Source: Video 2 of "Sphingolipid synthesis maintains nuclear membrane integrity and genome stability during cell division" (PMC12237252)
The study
The authors block the synthesis of sphingolipids, in particular long-chain bases, in yeast and human cells and examine the nucleus and cell division. Myriocin is a drug that specifically inhibits serine palmitoyltransferase, the first enzyme of this pathway.

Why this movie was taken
It is the drug-treated half of a pair; Video 1 shows the same cells without drug. The cells are human RPE-1 (hTERT-immortalised retinal pigment epithelial) cells expressing histone H2B tagged with GFP (green), which labels chromatin; the nuclear membrane itself is not labelled. They are grown in medium with lipid-depleted serum plus 5 µM myriocin. The related figure gives 20 h of myriocin; it is unclear whether filming starts after that time or covers it. Live fluorescence microscopy, one panel, one frame every 20 min, played at 1 frame per second; images are repeated in the file (about 56 distinct). No clock or scale bar is visible in the first and last frames. The plain dark bands at left and right are padding.

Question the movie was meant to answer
What do the chromatin and nuclei of these cells look like over time, including through any divisions, when myriocin is present?

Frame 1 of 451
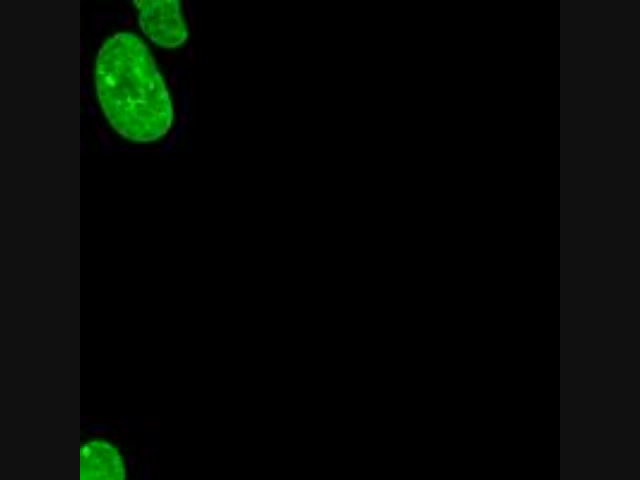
These RPE-1 cells are in interphase, with H2B-GFP incorporated into nucleosomes so that the chromatin fills each nucleus and marks its outline. The one nucleus wholly in view is a smooth oval with fine-textured, decondensed chromatin. Its few bright clumps are probably compact heterochromatin, and the dimmer patches may be nucleoli, which hold little histone. Two neighbours are cut off by the field edge, and neither shows condensed chromosomes. The empty-looking area may still contain cytoplasm, which is unlabelled.

Normally the nuclear envelope, continuous with the ER and supported by the lamina, holds this shape until mitosis. Chromosomes then condense, the envelope breaks down, sister chromatids separate, and membrane reseals around each daughter set. In RPE-1 cells this usually takes about an hour or less, so 20 min sampling will catch only a few stages of each division.

Myriocin blocks serine palmitoyltransferase, which joins serine to palmitoyl-CoA to begin long-chain base synthesis, and lipid-depleted serum limits rescue from outside. The experiment asks whether nuclei keep their shape and divide cleanly as sphingolipids run short. The complete nucleus shows no obvious deformity now, but prior drug exposure is uncertain, so this cannot be taken as an untreated baseline.

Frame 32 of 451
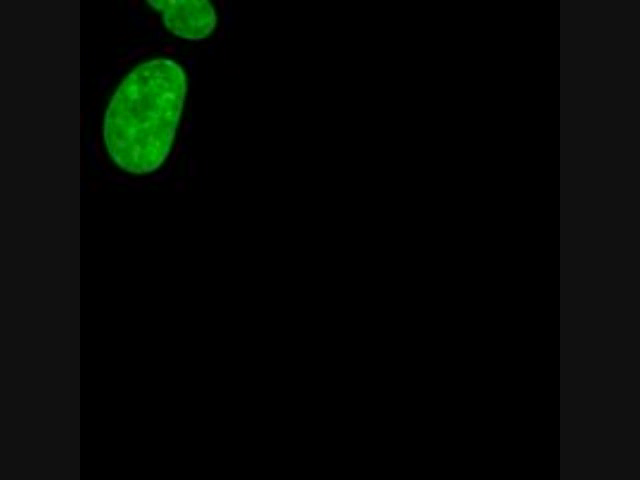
The complete nucleus stays in interphase over roughly an hour, its H2B-GFP chromatin decondensed and its outline smooth, while it turns and drifts a fraction of its own length. Its long axis swings from one tilt to the opposite one, and one flank looks flatter. This is probably ordinary nuclear repositioning in a motile cell: LINC complexes couple the envelope to actin and to microtubule motors such as dynein, which can turn and pull the nucleus. Its brightest heterochromatin clump persists through most of the turn, then looks fainter, perhaps because it left the focal plane.

The upper neighbour now shows a notch between a rounded lobe and chromatin cut off by the field edge. This could be one lobed nucleus or two touching or overlapping nuclei, since the envelope is unlabelled. It may predate filming, so it cannot yet be ascribed to myriocin. The lower neighbour has left the field, probably by migrating. No cell in view has visibly entered mitosis.

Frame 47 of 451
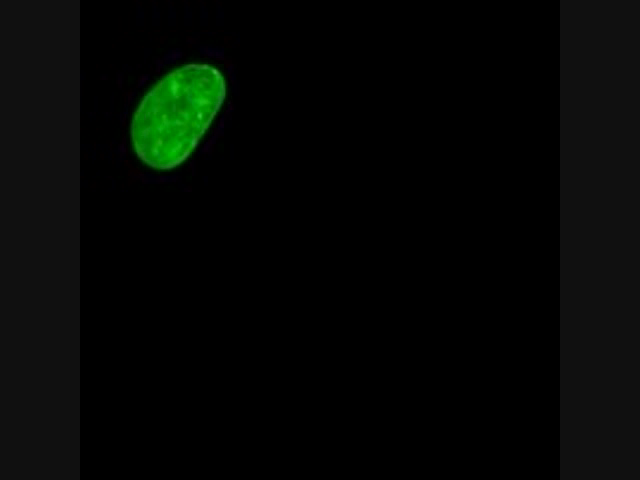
The remaining cell stays in interphase over the next 20 min, and its nucleus keeps turning in the same direction while moving away from the field's edge. Its chromatin turns as a unit: the bright clump, the bright patch at the tip and the flattened flank keep roughly the same positions relative to one another. This favours rotation of the whole nucleus over chromatin reorganising inside it, and fits the pulling through LINC complexes proposed earlier.

The flattened flank turns with the nucleus and is now straight to faintly concave. It may be where the centrosome and Golgi press against the envelope, as is common in interphase cells, or where actin bundles lie; neither is labelled. Such a mild shape is not evidence of a myriocin effect. The H2B-GFP rim looks crisper, probably because peripheral heterochromatin under the lamina is in better focus.

The notched neighbour has left the field, so whether it was one lobed nucleus or two remains unresolved.

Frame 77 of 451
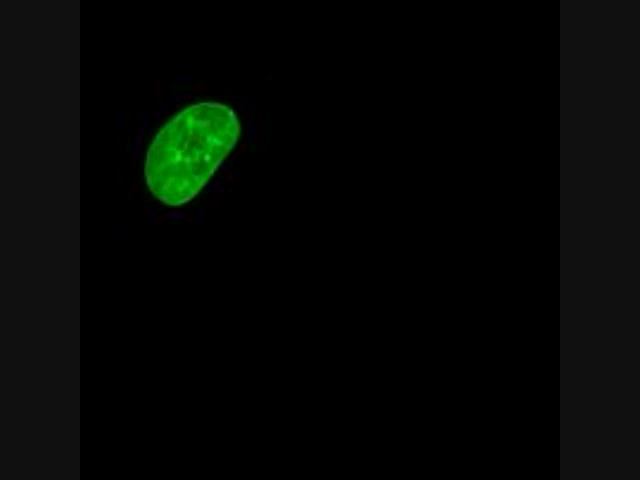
The cell remains in interphase over 40 min and shifts its nucleus by about a third of a nuclear length. Rotation has almost stopped, while translation continues, probably because the migrating cell carries its nucleus along. The nucleus could also be repositioning within the cytoplasm, since the cell edge is unlabelled.

Inside, the H2B-GFP pattern gains contrast: dim patches near the middle become clearer, with bright clumps around them. These are probably nucleoli, which exclude most histone, bordered by the compact heterochromatin that commonly surrounds them. A shift in focal plane could expose them this way. Early condensation before mitosis is possible, but no chromosome threads are visible and the outline is intact, so this is not evidence of prophase.

The flattened flank stays straight and keeps its place relative to the clumps, suggesting a lasting constraint or a stable feature of the envelope. There is no bleb, deep fold or micronucleus to suggest a myriocin effect.

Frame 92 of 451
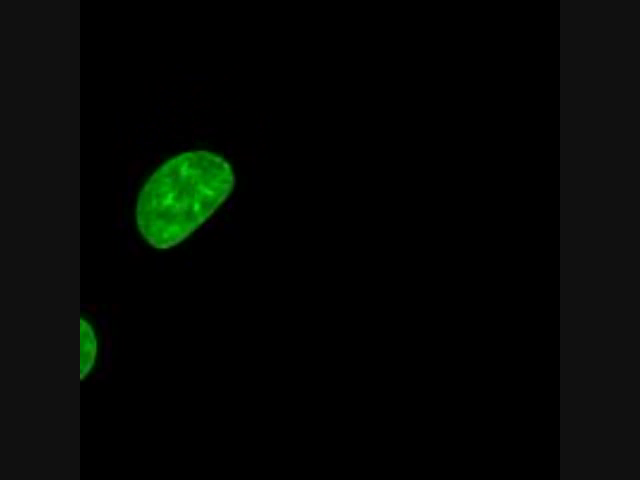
The cell is still in interphase and moves its nucleus by about two fifths of a nuclear length, probably within a single 20 min sampling step, while the nucleus turns by roughly ten degrees. If the nucleus has a typical RPE-1 length of 15 to 20 µm, this is about 0.3 to 0.4 µm per minute, a pace ordinary cell migration could produce.

The main H2B-GFP clumps and the straight flank keep their arrangement, so the chromatin is again carried as a unit. The central dim patches, probably nucleoli, have lost contrast instead of giving way to chromosome threads. This favours the focal-shift reading of the earlier sharpening over approaching prophase.

A second interphase nucleus, its visible rim smooth, has come partly into view at the field edge, probably through migration. It may be a former neighbour returning or a different cell. Neither nucleus shows a visible deformity that could be attributed to myriocin.

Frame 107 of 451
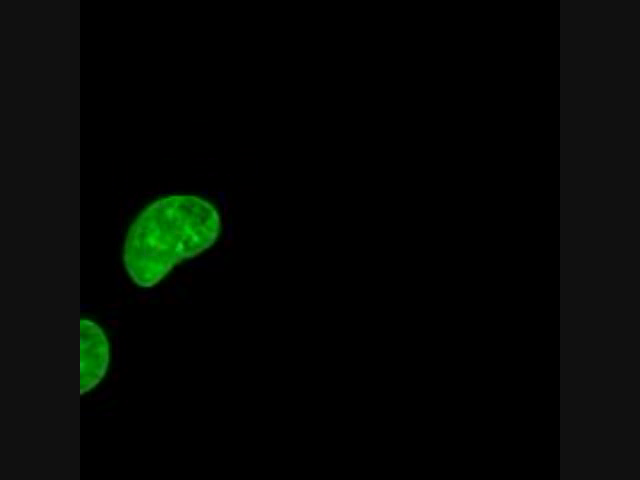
The cell's nucleus, still in interphase, buckles inward along its straight flank and becomes kidney-shaped within one 20 min sampling step, as it moves about a third of its length toward its narrower end. The H2B-GFP edge stays continuous around the indentation and the bright clumps beside it keep roughly their order, so the whole surface has probably folded in without chromatin spilling out or condensing for mitosis.

The bend forms on the flank that was already flattened, which supports a lasting local constraint there. Probable causes are microtubule forces around a nearby centrosome, or an actin bundle pressing in as the cell moves. A softer lamina or excess envelope membrane would make such a dent easier, and altered lipid supply under myriocin could contribute. Untreated interphase nuclei also dent, however, so this one event cannot show a drug effect; whether it relaxes or deepens will be informative.

The neighbour moves further into view, with a smooth rounded rim.

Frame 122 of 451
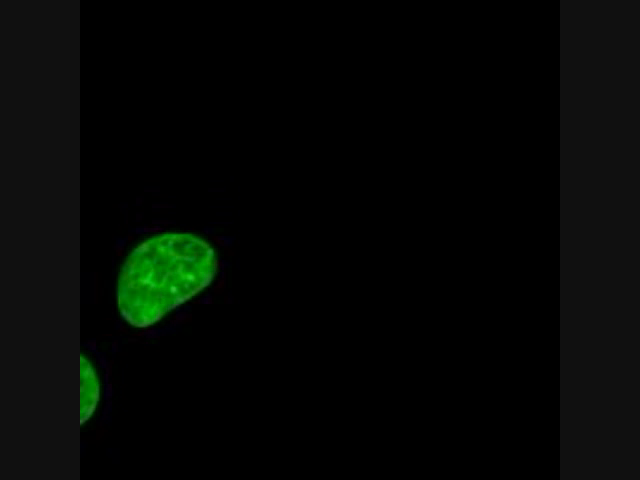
The interphase nucleus largely relaxes its dent within 20 min: the kidney-shaped flank opens to a shallow concavity. The bright H2B-GFP clumps beside it keep their order, so the envelope and chromatin probably recover together. Such quick reversal favours a temporary push from the cytoskeleton, released and then opposed by the stiffness of lamina and chromatin, over a permanent fold from surplus membrane. A slight tilt of the nucleus could also make the dent look shallower. Neither reading points to a lasting myriocin-induced deformity.

Dim patches, probably nucleoli, stand out again at the broad end. This contrast has come and gone before, without chromosome threads, so it does not suggest mitotic entry.

Both nuclei shift about a third of a nuclear length in nearly the same direction. Stage drift could produce this as readily as two cells migrating together, so this displacement is not a safe measure of cell speed.

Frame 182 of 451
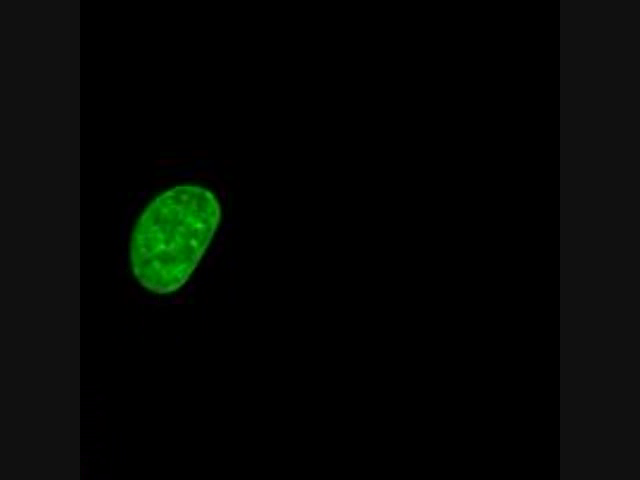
The cell stays in interphase for another 80 min, and its nucleus loses the dent completely. The recovery is not steady: a notch near the narrower end of the same flank briefly sharpens before the flank becomes straight, which it then remains for the last 40 min. A renewed cytoskeletal push followed by elastic recoil of lamina and chromatin would explain this, and the return to a straight flank argues against a permanent fold under myriocin. It does not rule out another dent at the same place. Recoil alone does not test lipid supply to the envelope.

The nucleus also turns slowly, by about 20 degrees, and the bright H2B-GFP clumps along the flank turn with it, so the whole body is again rotating. Clump and nucleolar contrast rises and falls without chromosome threads, so there is no sign of mitotic entry.

The two nuclei move apart, the neighbour finally leaving the field. Stage drift shifts both equally, so at least one is moving by cell migration or nuclear repositioning.

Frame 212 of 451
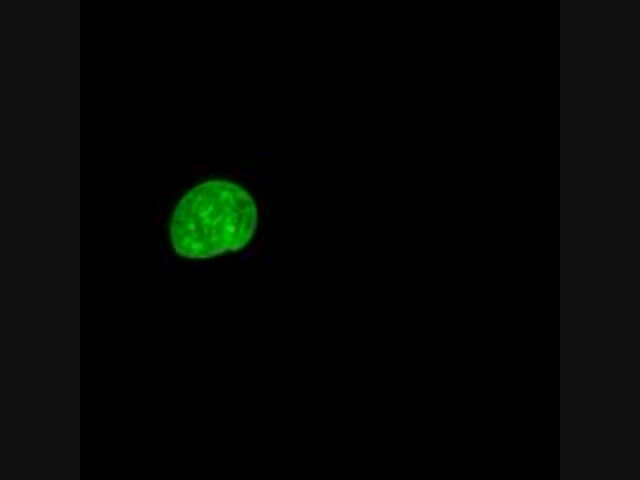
The cell is still in interphase, but over 40 min its nucleus becomes rounder and more compact. It shortens mainly along its long axis, and its projected area falls by perhaps a fifth. The cell is probably less spread, so actin presses its nucleus less flat and the nucleus can grow taller. Tilting, or true volume loss, could also shrink the outline. Cells also round up as they approach mitosis, but the H2B-GFP clumps form no chromosome threads, so entry is only a possibility.

The nucleus also turns by roughly 30 degrees, opposite to its previous rotation, and the old flank, after staying straight at first, creases into a sharp notch beside a persistent bright clump. Streaks of H2B-GFP near the notch may be wrinkles in a slack envelope, as expected when a flattened nucleus rounds up. This flank has now dented repeatedly, which points to recurring cytoskeletal load or a local weak spot. Myriocin could contribute, but this cell alone cannot show it.

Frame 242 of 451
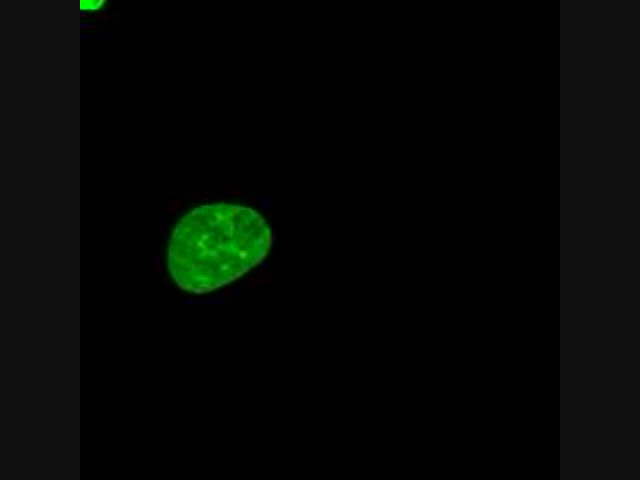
The cell remains in interphase and its nucleus spreads out again over 40 min. Within the first 20 min the notch and its streaks disappear as the nucleus lengthens, then the nucleus broadens, leaving a projected area perhaps a quarter to a third larger. The H2B-GFP signal becomes dimmer between the clumps, as expected if the same chromatin lies in a flatter nucleus. The cell has probably respread, with tension across the actin cap pressing the nucleus down and pulling wrinkles out of its envelope; a change in tilt or focus could contribute.

This reversal weakens the possibility that the earlier compaction was mitotic rounding or lasting volume loss. It supports a slack, reversible wrinkle over a fixed myriocin-induced fold, though the same flank remains straight.

A much brighter nucleus or chromatin mass now enters at the field corner. It could be condensed, more compact or richer in H2B-GFP, and too little is visible to decide.

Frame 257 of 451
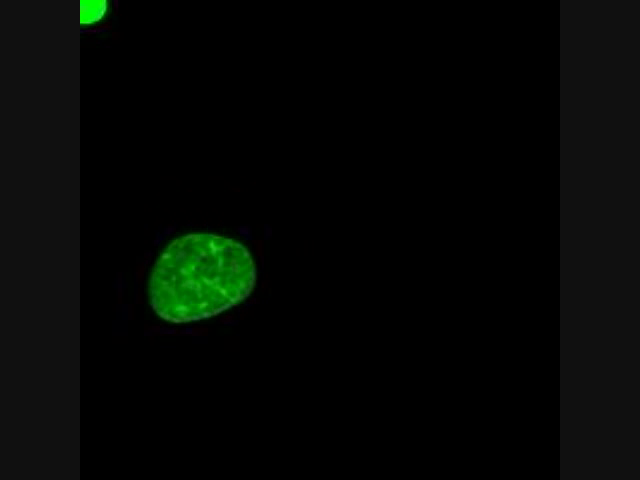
The cell stays in interphase and keeps its nucleus spread over 20 min: the projected area barely changes, so the flattening proposed earlier has held rather than rebounded. The long-straight flank now bows slightly outward as the nucleus turns by a few degrees, which fits reduced pressure there or a more taut envelope.

Near that flank, where a bright clump lay before, the H2B-GFP signal forms a thin oblique streak reaching toward the edge. It is probably a shallow envelope wrinkle lined with peripheral heterochromatin, or clumps brought into line by a focal shift. A single streak without chromosome threads elsewhere does not suggest prophase, and the rim remains smooth.

The bright neighbour shows a smooth, rounded border, more like a compact or H2B-GFP-rich nucleus than a metaphase plate. Its signal is saturated, which hides any texture, so a condensed mitotic or dying cell remains possible. Both bodies move the same general way but unequally, so stage drift alone cannot explain it.

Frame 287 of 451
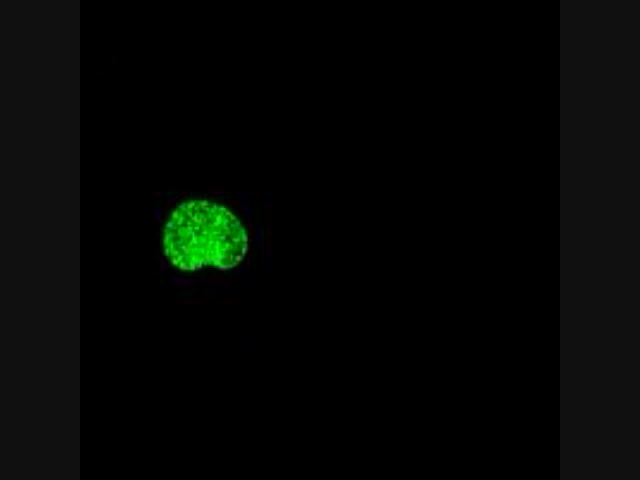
The cell has probably entered prophase. After another 20 min of little change, its H2B-GFP chromatin abruptly breaks up into many bright grains and short strands throughout the nucleus, within one 20 min sampling step. Condensin-driven compaction after Cdk1 activation would produce this texture. The projected area falls by about a third as the signal brightens, fitting the same chromatin held in a rounder, taller nucleus while the cell loosens its adhesions. Earlier changes in contrast and area lacked this granularity. Apoptotic condensation is less likely without smooth dense masses or fragments.

The sharp outline suggests the envelope still confines the chromosomes. A deep dent has formed on or near the recurrently indented flank, with dense chromatin beside it. In other cells, centrosomes and their microtubules indent the envelope before it breaks down, and envelope-bound dynein tethers centrosomes to the nucleus at this stage in RPE-1 (PMC10791920), so the dent need not reflect myriocin; centrosomes are unlabelled here.

The very bright neighbour has left, its state unresolved.

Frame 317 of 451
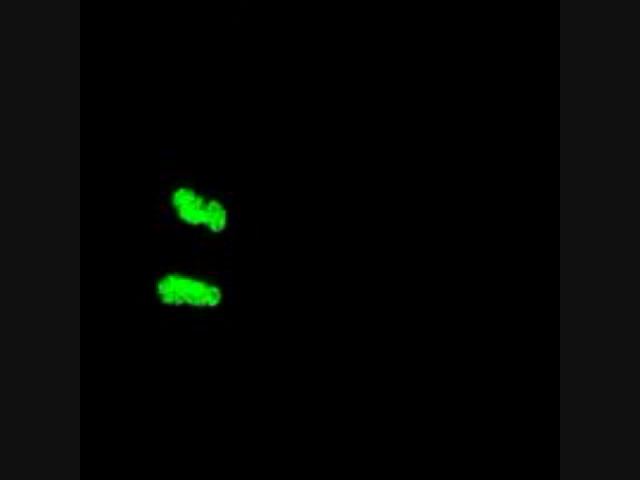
The cell completes chromosome segregation, confirming the prophase call. Within 20 min the nuclear outline gives way to a dense chromosome plate with arms projecting from it, in late prometaphase or metaphase, so the envelope has broken down and microtubules have brought the kinetochores toward the spindle equator. Over the next 20 min the sister sets separate at right angles to the plate, to about a prophase nuclear length apart. This implies that the spindle checkpoint was satisfied and that APC/C-triggered separase cut cohesin, even with myriocin present. Untreated RPE-1 cells average about 25 min from rounding to segregation (PMC7072206), so 40 min from a still-bounded prophase nucleus shows no long mitotic delay.

The daughter masses are now compact with smoother edges, which fits late anaphase or telophase. No bridge or lagging chromosome is visible, although a faint one could be missed.

One mass is an even bar; its sister is pinched into two joined lobes, with the deeper cleft facing away from its sibling. Chromosome sets can bend around a spindle pole, notably when NuMA builds up there (PMC12669695), which would leave such a pole-side hollow. Membrane is probably sealing around both sets now, so if the cleft persists as the chromatin expands, that would point toward faulty nuclear reshaping.

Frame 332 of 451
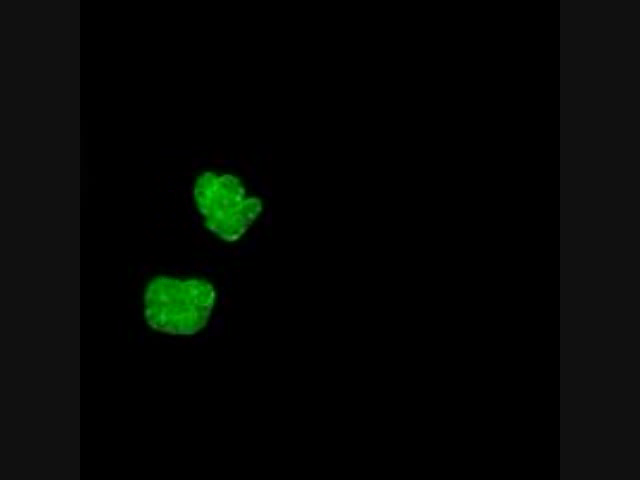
The two daughters are leaving mitosis and rebuilding interphase nuclei. Within 20 min each compact chromatin mass roughly doubles in projected area, and its H2B-GFP dims and evens out, as expected when Cdk1 activity falls, chromosomes decondense, and nuclear import through a newly sealed envelope swells the nucleus. Their continuous, sharp chromatin borders suggest sealing has occurred. The daughters also move further apart, probably as they respread.

Expansion does not smooth them equally. The pinched daughter keeps a deep cleft on its pole-facing side, with a lobe standing off the main body and a shallower notch dividing the rest. Its sister is blocky, with only a shallow dent facing its sibling. The cleft was probably inherited from the telophase chromatin and then enclosed by membrane. Limited membrane supply or faulty lamina assembly under myriocin could hinder its opening, but early G1 nuclei are often lobed in untreated cells too, so persistence over hours matters more. Neither daughter shows a separate micronucleus or a connecting bridge.

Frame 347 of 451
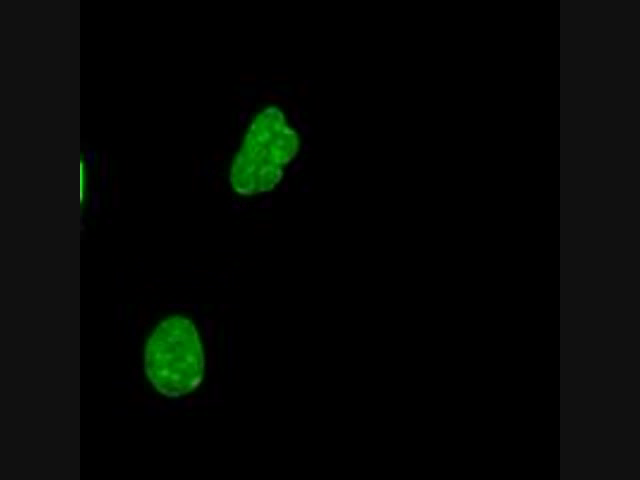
The daughters reach a more mature early G1 state, but only one rounds out. Within 20 min the blocky daughter becomes a smooth oval and loses its sibling-facing dent, with little change in area. Its envelope and lamina have therefore probably been remodelled rather than merely inflated, as the cell respreads and stretches the nucleus.

The pinched daughter lengthens and opens its deep cleft into shallower notches, yet one flank still carries two or three bulges. Lobes enclosed at mitotic exit are probably merging incompletely, although uneven cytoskeletal pressure could also hold them. Because both daughters share the same drug exposure, myriocin alone does not dictate the outcome; it may make recovery less reliable, which needs the untreated comparison.

H2B-GFP dims and resolves into separate clumps in both, consistent with continuing decondensation. The daughters roughly double their separation, probably by migrating apart, and no chromatin bridge or micronucleus is visible. A very bright chromatin body reappears at the field edge, too little exposed to classify.

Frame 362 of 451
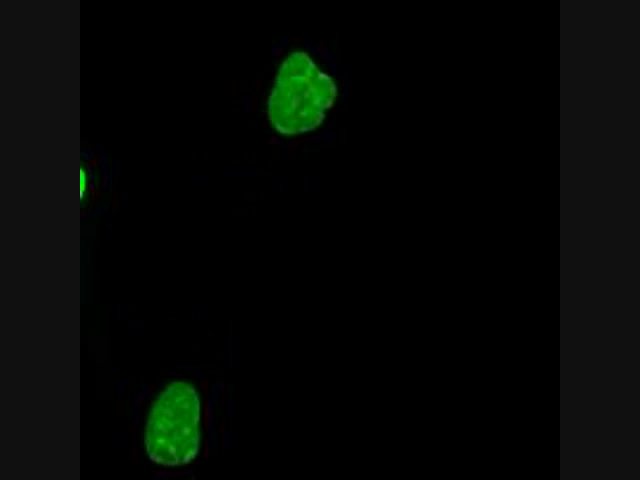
The daughters are migrating apart in early G1, and the lobed one is recovering its shape only in part. Over 20 min each nucleus travels roughly three quarters of its length in nearly opposite directions, while the bright body at the field edge barely moves, so cell migration rather than stage drift separates them.

The lobed nucleus becomes shorter and broader, and its lower bulge becomes much less distinct, leaving only a small corner, probably as respreading and lamina remodelling pull on the shallow fold. Whether that lobe has merged or merely been flattened cannot be told from one outline. The other bulge remains, set off by a notch on either side. A thin curved H2B-GFP line now crosses the nucleus near its narrower end, probably peripheral heterochromatin along an infolded envelope or an overlap between lobes. The remaining deformity may therefore include surplus surface folded inward, which myriocin could favour, though recent mitosis alone could also leave it.

The sister narrows slightly along its path and one flank flattens, which migration forces can explain. Neither daughter shows a micronucleus or bridge.

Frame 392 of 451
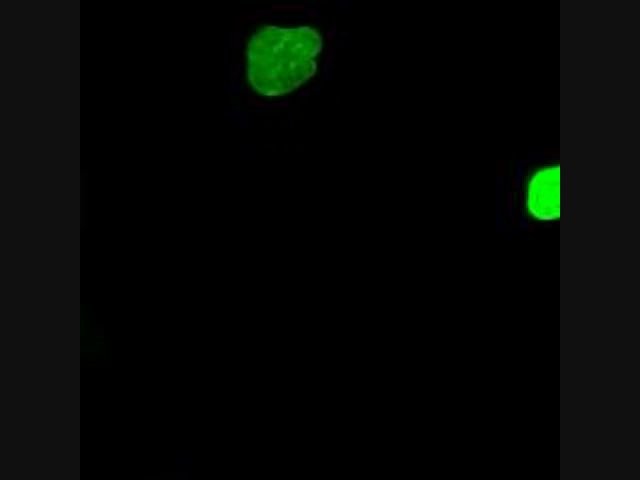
The lobed daughter, still in interphase, first loses more of its shape and then partly recovers it, within 40 min. In the first 20 min its notches deepen until two large lobes and a small, dimmer bud stand off the main body, with curved H2B-GFP lines at the lobe bases. These lines probably mark peripheral heterochromatin along infolded envelope. In the next 20 min the lobes draw into a broader body that keeps one sharp side cleft and a shallow dent. The bud now seems to be part of the cleft's margin, though a tilt of the nucleus could hide it.

Recovery after division is therefore not steady: the lobe at the lower side stands out again after it had become less distinct. A compliant envelope with surplus surface, reshaped by cytoskeletal forces, would explain both phases. Myriocin could favour this.

The smooth sister has left the field, and a saturated, rounded chromatin body, probably a different cell, enters at the opposite side from the earlier one.

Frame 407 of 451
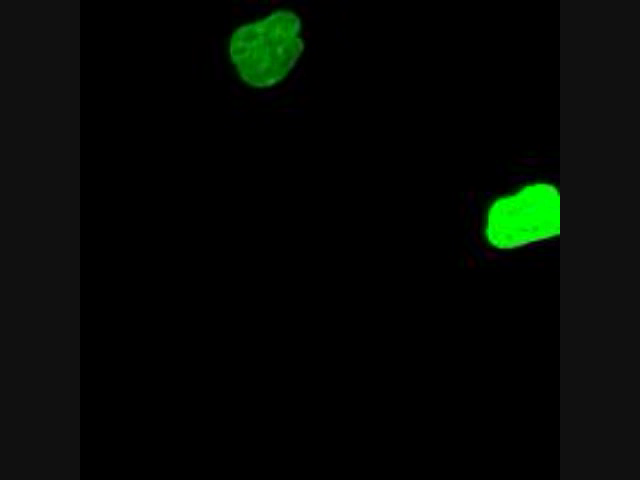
The lobed daughter remains in interphase and keeps its main folds for another 20 min, rather than completing the recovery. Its side cleft persists but looks shallower, while the dent next to it still sets off the same rounded lobe, which now stands out slightly more. A slight new indentation appears on the opposite flank, and fine H2B-GFP streaks cross the interior, probably heterochromatin along envelope wrinkles. Cytoskeletal forces are probably shifting slack surface from one fold to another without removing it; myriocin could sustain that slack, though a small turn or tilt could also alter the profile.

The very bright neighbour comes further into view as a large, smooth-edged body with a shallow notch in one flank. Its size and contour favour an interphase nucleus rich in H2B-GFP over a metaphase plate or dying cell, though saturation hides its chromatin texture. It moves away from the field edge as the daughter moves in a different direction, so at least one cell is migrating.

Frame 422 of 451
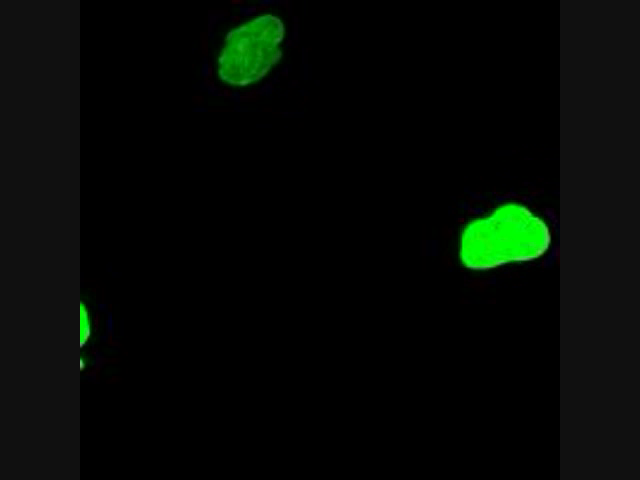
The lobed daughter, still in interphase, draws its nucleus into a narrower oval over 20 min, with a projected area about a sixth smaller. One broad shoulder pulls in and the side cleft becomes shallower, leaving a small notch on each flank that sets off the same end lobe. Fine H2B-GFP streaks remain inside, so the slack surface has probably been redistributed rather than lost. Partial retraction of the cell would produce this, although tilt could narrow the profile too.

The bright neighbour migrates fully into view and shows a large nucleus with about three shallow lobes and a slightly concave opposite flank, which strengthens the interphase reading. It did not come from the division seen here, so uneven nuclear shape is not unique to that daughter; its own history is unknown.

A third cell brings chromatin to the opposite edge, with a small separate-looking spot beside it. This could be a micronucleus, the first candidate here, or the tip of a lobe joined outside the field.

